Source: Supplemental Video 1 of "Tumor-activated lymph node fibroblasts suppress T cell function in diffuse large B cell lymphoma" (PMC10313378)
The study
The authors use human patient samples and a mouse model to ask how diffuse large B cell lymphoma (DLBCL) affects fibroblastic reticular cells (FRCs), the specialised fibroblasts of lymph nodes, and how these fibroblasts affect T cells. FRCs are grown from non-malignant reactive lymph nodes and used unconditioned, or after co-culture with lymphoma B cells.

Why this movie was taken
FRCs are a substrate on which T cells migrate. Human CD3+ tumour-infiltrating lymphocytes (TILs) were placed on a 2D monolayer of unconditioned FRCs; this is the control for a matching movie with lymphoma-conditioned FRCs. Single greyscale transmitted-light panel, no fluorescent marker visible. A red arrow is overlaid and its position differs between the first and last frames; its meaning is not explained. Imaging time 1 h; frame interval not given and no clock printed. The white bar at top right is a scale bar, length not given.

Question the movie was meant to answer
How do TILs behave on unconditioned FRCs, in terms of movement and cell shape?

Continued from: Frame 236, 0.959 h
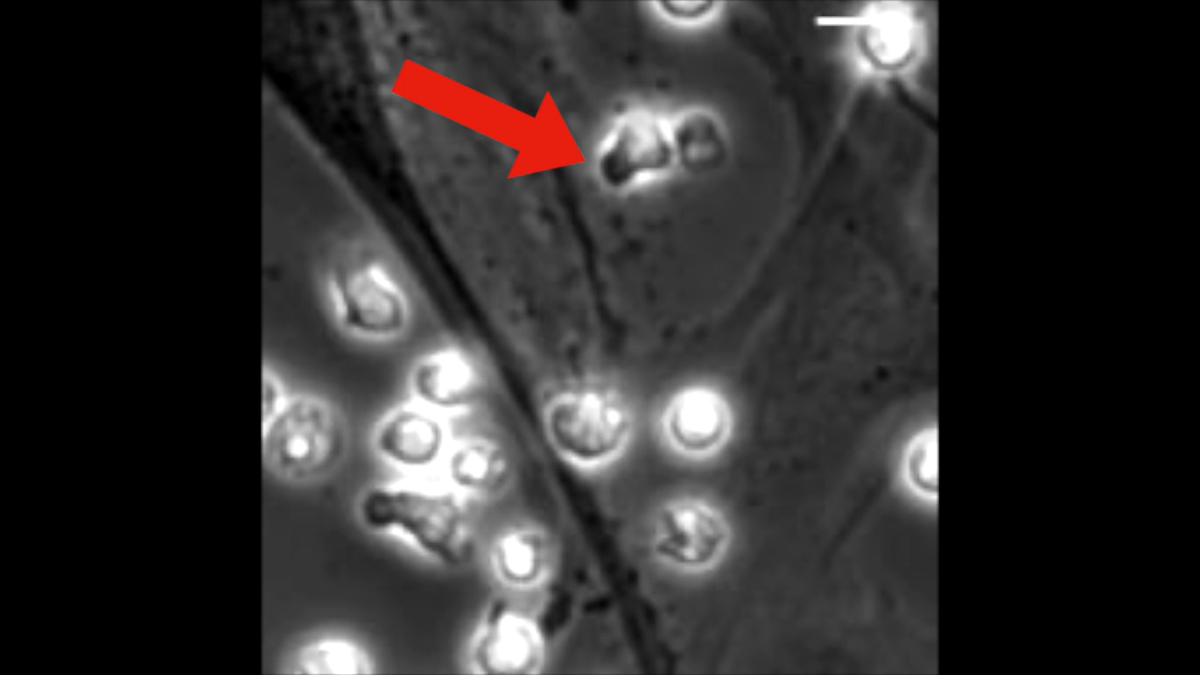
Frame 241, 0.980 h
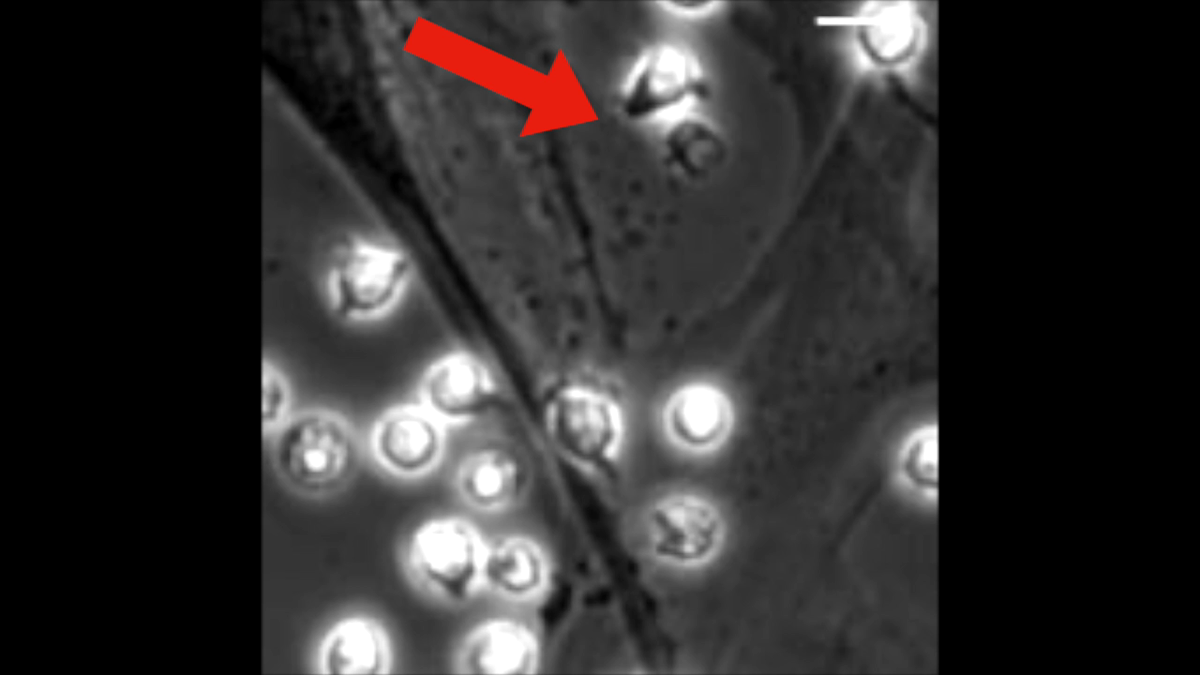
The arrow-tracked TIL keeps crawling over the FRC, so its turn toward the dim TIL was a brief deflection rather than a stop. It moves about one body length around that neighbour and is now bright and thick, with two dark, drawn-out points on the side it came from. These are probably rear adhesions stretched as myosin contracts the cell. The dim TIL stays nearly in place, still close or touching, but gains small dark points, so its cortex is active too.

On the smooth area, the larger TIL has lost its rear knob and gathered into a compact cell near its former front, consistent with rear retraction completing a crawling step. It now touches a smaller TIL. The upper TIL extends a thin process onto the FRC border, and the TIL farther up grows angular and reaches it again. The formerly phase-dark TIL keeps its lobes but adds a dark process along the border, opposite them. The stationary round TIL remains unpolarised. A single step after a held image hides the order.

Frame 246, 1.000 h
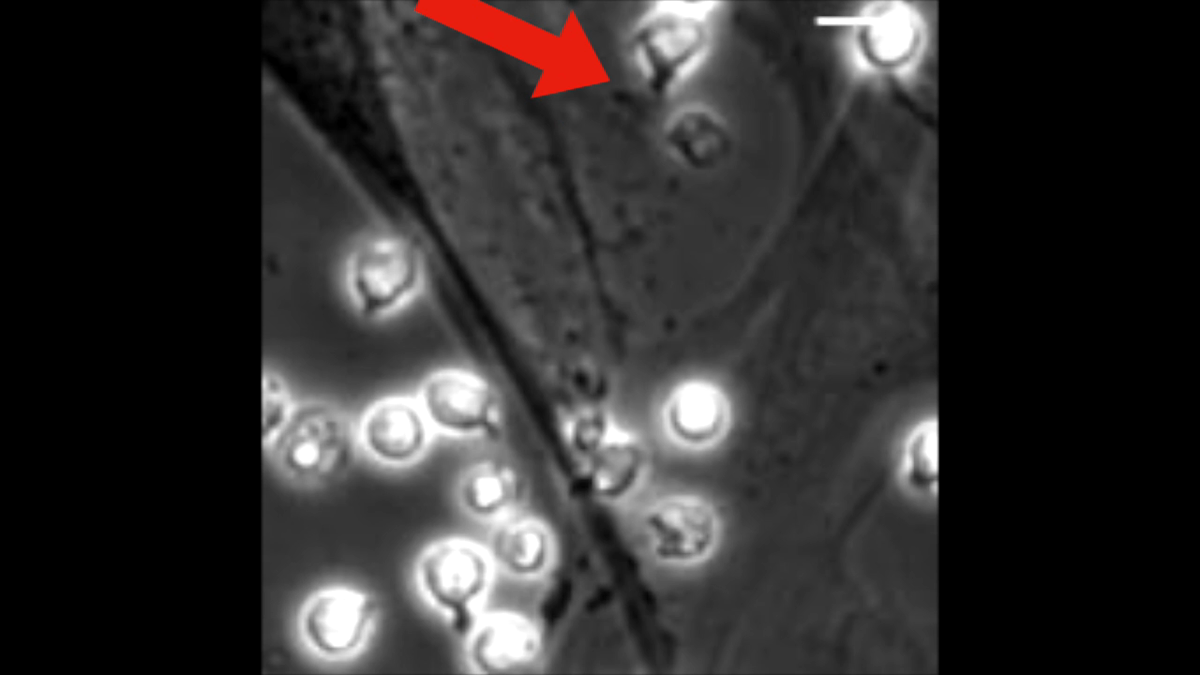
The arrow-tracked TIL ends the hour still crawling on the FRC. It advances about half a body length past the dim TIL, drawing its two rear points into one dark knob that faces back the way it came, which fits a uropod. It leaves the dim TIL and meets another cell ahead.

The formerly phase-dark TIL moves roughly two-thirds of a body length along the border, in the direction of its dark process, so that process was probably leading. A small bright body stays where the cell had been, perhaps a constricted rear or shed membrane; the dark specks beyond it may be FRC granules, since similar ones lay there before.

On the smooth area, the larger TIL parts from the smaller one and extends a dark knob toward a round cell farther along the border; the slight shift that way leaves protrusion or tether open. The upper TIL shortens its process. The round TIL stays unpolarised.

Unconditioned FRCs thus permit repeated polarisation, crawling and reversible contact, though not in every TIL. A single step after a held image hides the order.

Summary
FRCs provide an adhesive surface on which TILs can polarise, push out an actin-rich front and contract their rear. At 0.000 h the TILs are few and already mixed in shape. By 0.143 h some have crossed several body lengths while others hold still. From 0.282 to 0.551 h TILs crawl in different directions, stop at or follow the long FRC border, and touch one another briefly. One turns phase-dark, probably spread on or partly beneath the FRC, then becomes compact and bright again by 0.714 h. By 0.678 h TILs line the border, probably in part because floating cells settle. The arrow first marks a bright TIL at the FRC edge that hardly travels and then leaves the field. It next follows a TIL that moves in bouts: about three body lengths over the FRC from 0.571 to 0.678 h, little net progress among neighbours from 0.714 to 0.857 h, then about four body lengths by 1.000 h, with a round pause at 0.898 h and a uropod-like rear at the end. The FRCs barely change shape. The file holds 50 distinct images, each repeated for five frames throughout. If they are evenly spaced over the hour they are about 1.2 min apart, so briefer events are missed and path speeds are lower limits.

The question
On unconditioned FRCs, many TILs are motile and change shape repeatedly, alternating between round, wedge-shaped, elongated and spread forms, with short, reversible contacts. Movement is uneven: one round TIL stays nearly in place from about 0.06 h, a granular TIL below it creeps only about one body length, and a weak-halo TIL moves little. The movie answers the question partly. Crawling on the FRC itself is clearest before 0.1 h, from 0.571 to 0.678 h and from 0.857 to 1.000 h; shape cycling shows at 0.678, 0.796 and 0.898 h. Many other TILs lie on a smooth area that may lack FRCs. Settling cells, the coarse sampling and an unlabelled scale bar prevent absolute speeds or a firm motile fraction, and this movie alone cannot show what lymphoma conditioning changes.

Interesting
1. A TIL became phase-dark and spread, then compact again (0.143–0.714 h). It may slip under FRCs, perhaps to reach matrix or antigen there. I am moderately sure of the reversible change, unsure of its location. Confocal z-stacks with labelled membranes, with and without integrin LFA-1 blockade, would test this.

2. TILs often gather at and move along the FRC border (0.282–0.678 h). The edge may concentrate adhesion ligands or chemokine, or simply be a physical step. Confidence is low to moderate, because settling adds cells. Compare edge dwell time with simulated random walks, then block CCR7 or ICAM-1 and use inert ridges as a control.

3. The round TIL stayed unpolarised despite repeated neighbour contacts, while others cycled through shapes. On cultured lymph-node stroma, blocking chemokine (Gαi) signalling abolishes both polarity and migration, whereas blocking LFA-1 stops movement but not polarity (PMC4865483). A missing chemokine response would therefore fit better than missing adhesion, but it could also be a quiescent, exhausted or dying cell. The difference in behaviour is clear; its cause is unknown. Combine tracking with viability dye and CD4, CD8 and PD-1 staining, and add CCL21 to test whether it can respond.

